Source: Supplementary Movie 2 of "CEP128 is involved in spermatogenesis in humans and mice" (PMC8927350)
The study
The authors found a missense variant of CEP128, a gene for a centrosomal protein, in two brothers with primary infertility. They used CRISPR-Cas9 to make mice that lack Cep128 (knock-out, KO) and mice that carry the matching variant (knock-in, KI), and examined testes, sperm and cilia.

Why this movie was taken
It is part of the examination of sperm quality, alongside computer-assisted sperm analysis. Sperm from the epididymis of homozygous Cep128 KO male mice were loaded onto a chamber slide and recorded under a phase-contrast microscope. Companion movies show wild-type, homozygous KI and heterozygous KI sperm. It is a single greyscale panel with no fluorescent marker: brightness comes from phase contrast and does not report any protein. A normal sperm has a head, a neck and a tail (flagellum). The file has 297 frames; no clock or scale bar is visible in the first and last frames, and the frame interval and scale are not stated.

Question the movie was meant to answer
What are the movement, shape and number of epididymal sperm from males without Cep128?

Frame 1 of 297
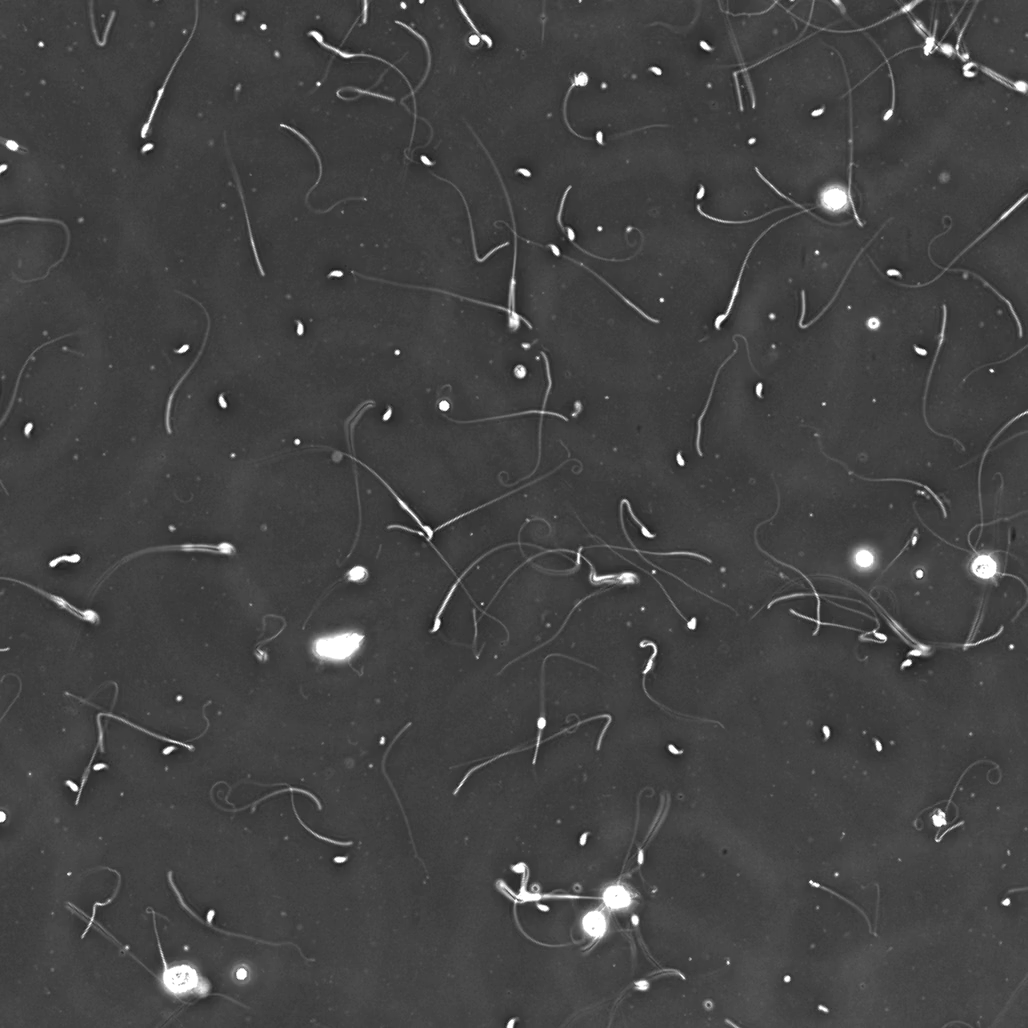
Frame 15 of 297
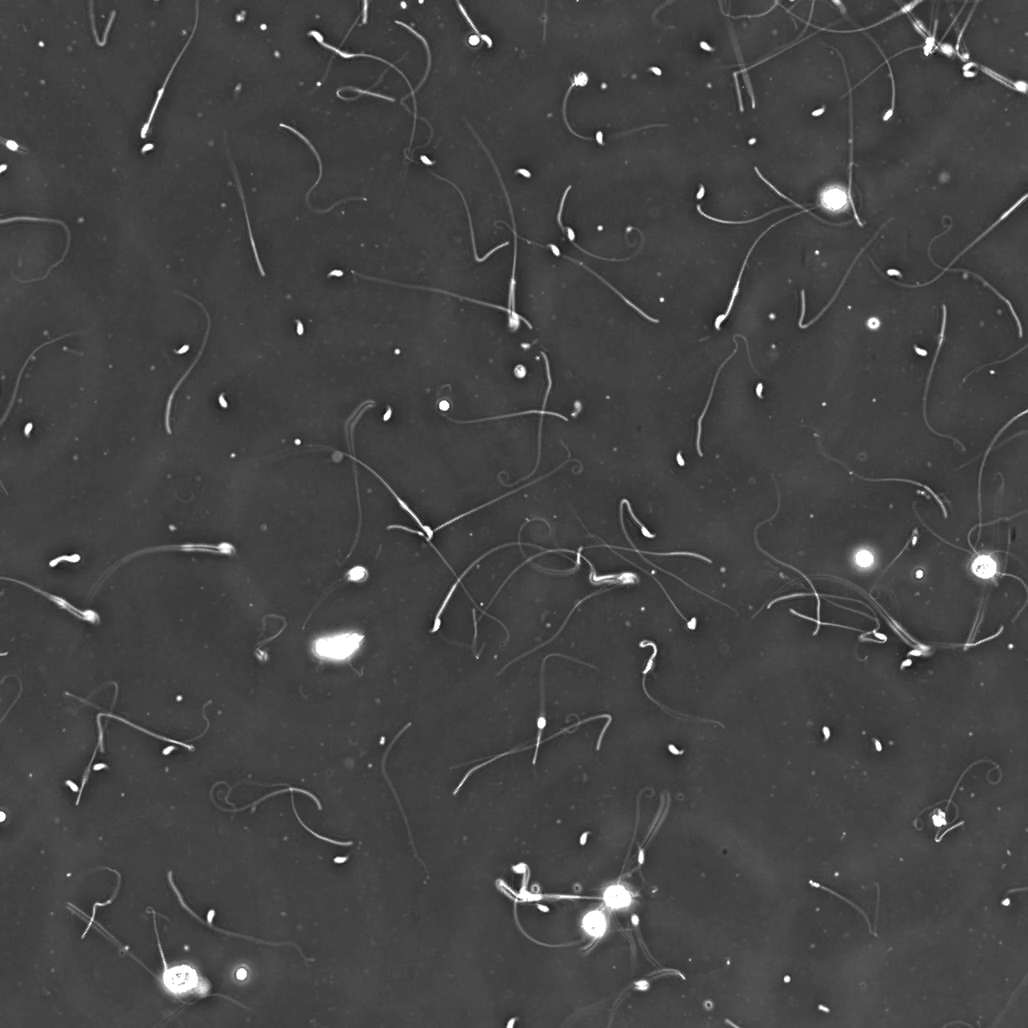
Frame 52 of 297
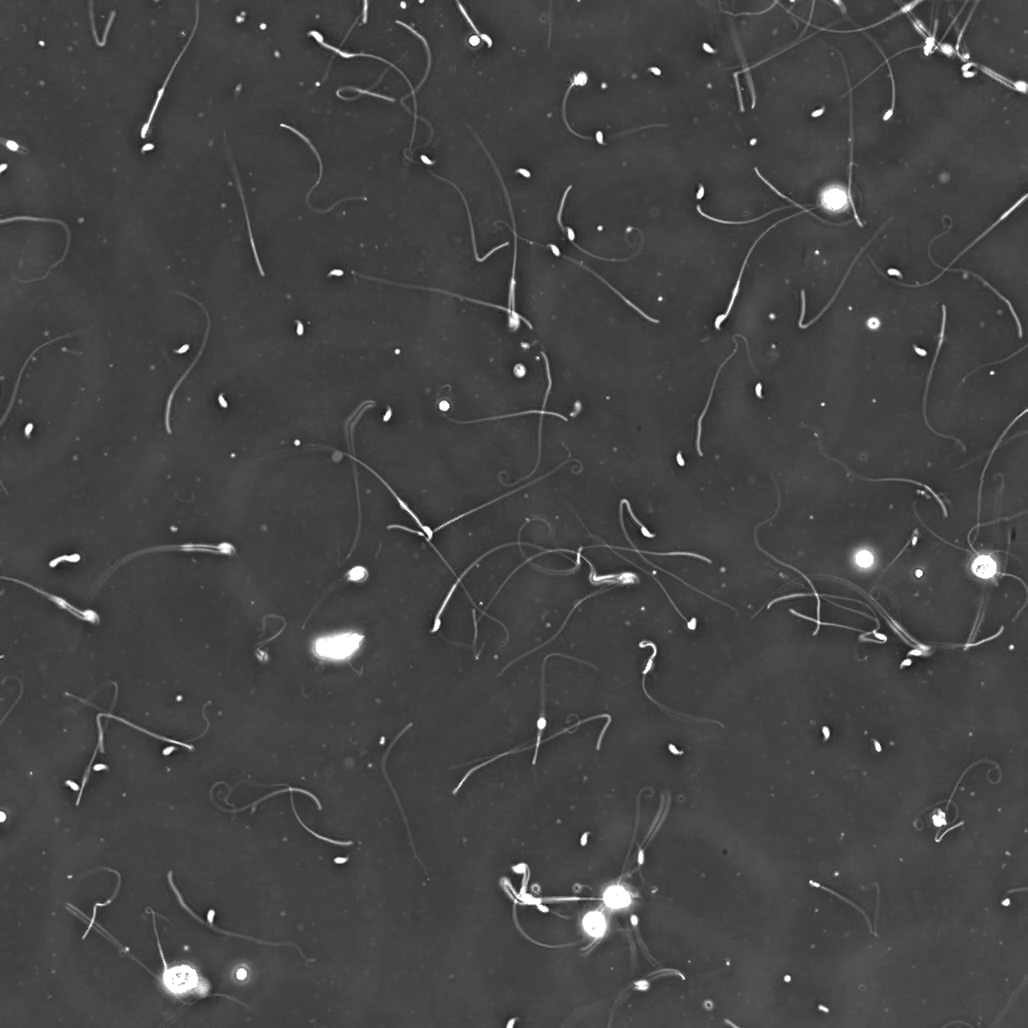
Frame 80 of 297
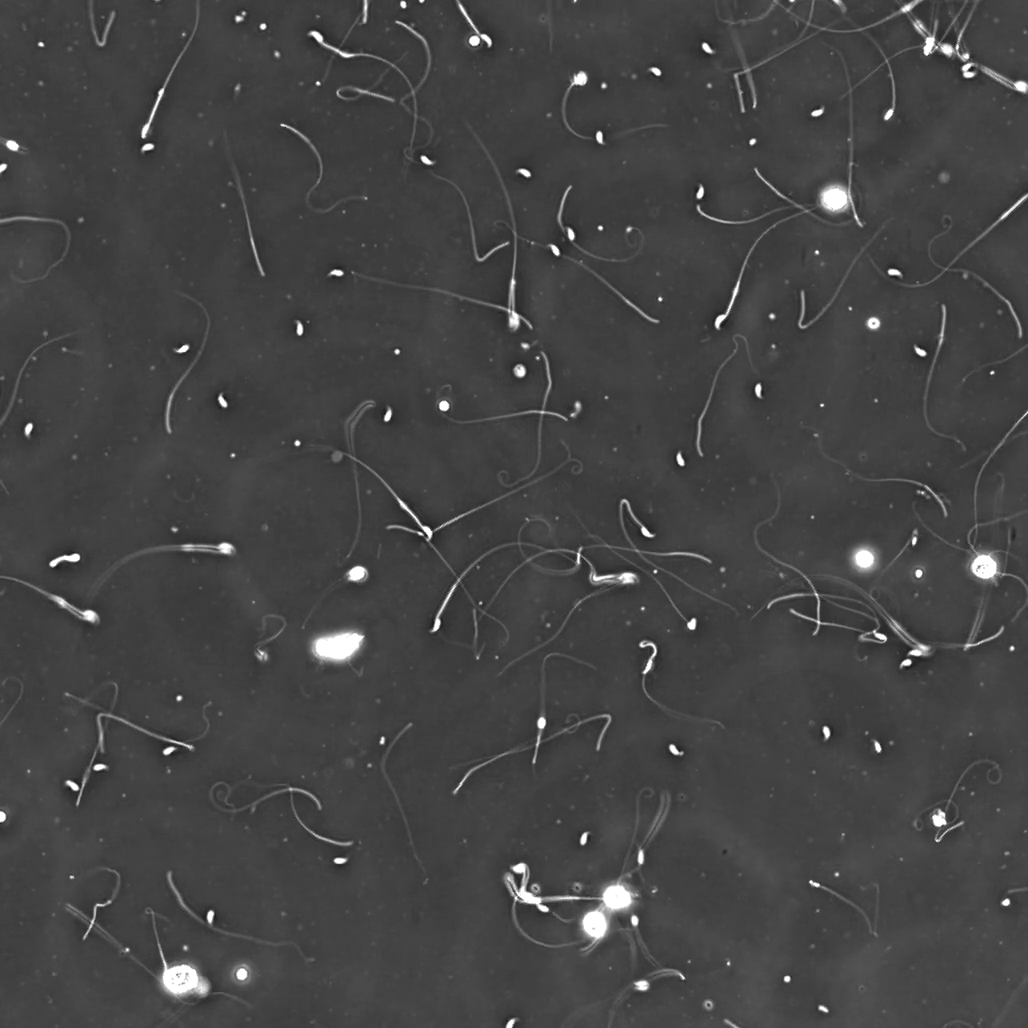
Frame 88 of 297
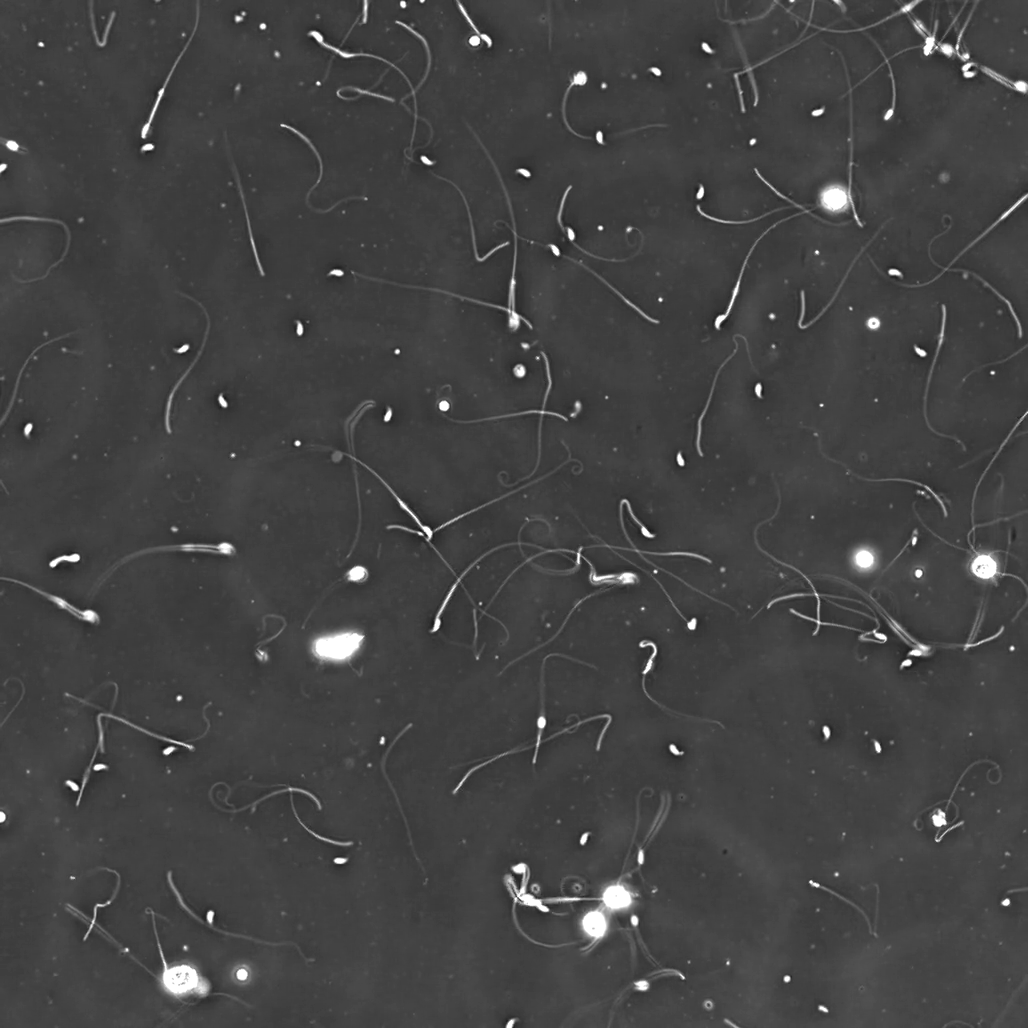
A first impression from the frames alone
Tails without visible heads stay immotile, so failed head–tail coupling alone does not readily explain the lack of swimming. Seen: many flagella have no visible head, and the isolated ones lying inside the field keep their curves throughout. The clear beating is confined to the folded tail in the clump and the flagellum crossing the field's edge. Established: in some mouse mutants whose sperm lose their heads, separated tails can still be motile. Inference: loss of Cep128 may cause a second defect in the axoneme, energy supply or viability, beyond a weak neck. Alternatively, these tails may be dead or stuck to the glass.

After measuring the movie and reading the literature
Headless Cep128-null sperm tails mostly lie still
In one recording of sperm from mice lacking Cep128, 30 of 33 scored headless tails barely moved, but so did 11 of 13 tails with heads, and the paper already reports damaged tail cores that could explain this.

The causal claim could not be tested: there is no viability stain, reactivation or non-stick chamber, and I did not score headless wild-type tails as a control. What follows concerns one knock-out movie.

Many heads and tails in the field are separate, and the first reader is largely right that the tails lie still. Of 33 headless tails I scored, 30 shifted by no more than about 2.1 pixels in 297 frames, while the same measurement picked out tails seen to beat. Image drift is below half a pixel and no frames repeat.

The claim is not absolute. Two headless tails creep slowly. A third, near the top, changes the curve of its bright segment and wanders about 12 pixels; it may be weakly active or tugged from outside the frame. The reader missed other active tails, including a vigorous one at the top edge. The top- and right-edge active tails end outside the frame, so they cannot be called headed or headless.

The useful comparison is with tails that kept heads. In the same field 11 of 13 headed or apparently headed tails are still; one vibrates and one shifts slowly. Headless tails in fact moved slightly more than headed ones (p=0.001 and 0.01), by about a pixel, as free heads do. The homozygous knock-in field, where tails with heads are plain by eye, is also still, while wild-type and heterozygous fields move. Stillness is therefore not limited to headless tails. This fits the inference that a weak neck alone does not explain failed swimming, but gives headless tails no special standing.

The proposed second defect is already in the paper. Knock-out sperm are mainly decapitated or decaudated, motility is about 3% against 57%, and electron microscopy was done to ask whether flagellar structure is to blame. Central microtubules were missing or disordered (Fig. 5b, Supplementary Fig. 4c). I did not find motility split by headed and headless tails.

The combination is known elsewhere: Ccdc113 knock-out mice have headless sperm, disordered axonemes and complete immotility. Separated tails do move in Odf2 heterozygotes, but that paper classes ordinary headless tails as immotile.

An intrinsic flagellar defect is most likely, about 70%. Cell death or energy loss (18%) and sticking to glass (8%) remain open. The stillness is seen; its cause is inferred. The finding is real in outline, mostly explained by the source and of low added interest.

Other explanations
1. Dead or energy-depleted tails (about 18% as main cause). For: loose heads and debris; testis proteomics with lower energy-metabolism and higher proapoptotic proteins. Against: some neighbours in the same drop beat. No viability test was found in the text searched.
2. Adhesion to the glass (about 8%). For: most tails keep fixed shapes, and WT and KI/+ fields also hold some static sperm. Against: those fields mostly move, and h32 and h33 creep. Identical handling could not be verified.
3. Head loss itself stops the tail (about 3%). Against: 11 of 13 headed tails are still too, and headless h34 flexes, though tugging on h34 from outside the frame is not excluded.
4. Video freezing or repeated frames (below 1%). Against: no zero-difference frames and moving tails in the same frames; compression could hide sub-pixel trembling.

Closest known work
Nearest: PMC8927350 (source, opened): same sperm with decapitation, axoneme defects and near-immotility. Left as new: only the tail-by-tail split in one movie.
PMC11643634 (CCDC113, opened): knockout mouse with headless sperm, disorganised axoneme and completely immotile sperm; same combination, different gene.
PMC6776547 (Odf2 +/-, opened): separated neckless tails are motile, supporting the first reader's premise; but its Table 1 lists headless tails of conventional decapitated/decaudated sperm as immotile, and its discussion cites patients with motile headless tails, so the premise is mixed.
PMC11538371 (CCDC28A, opened): head-tail coupling defects with immotile sperm.
PMC8363609 (CENTLEIN, opened for motility words, no match). PMC10735225 (CFAP52, search abstract only): mixed headless and flagellar-defect phenotype.

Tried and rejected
Whole-movie standard deviation as a motility map: slow sub-pixel drift and the brightness step light up every bright edge. Reading the lower headless correlations (p=0.001 and p=0.01) as beating: not adopted, since displacements are about 1 px like those of free heads, but weak residual movement is not excluded. One run failed on a library argument and was redone. Kymograph periods of 10-30 frames are not a beat frequency: interval unknown, and still tails give similar values. My earlier count of 12 of 13 still headed tails was corrected to 11, because H8 vibrates.

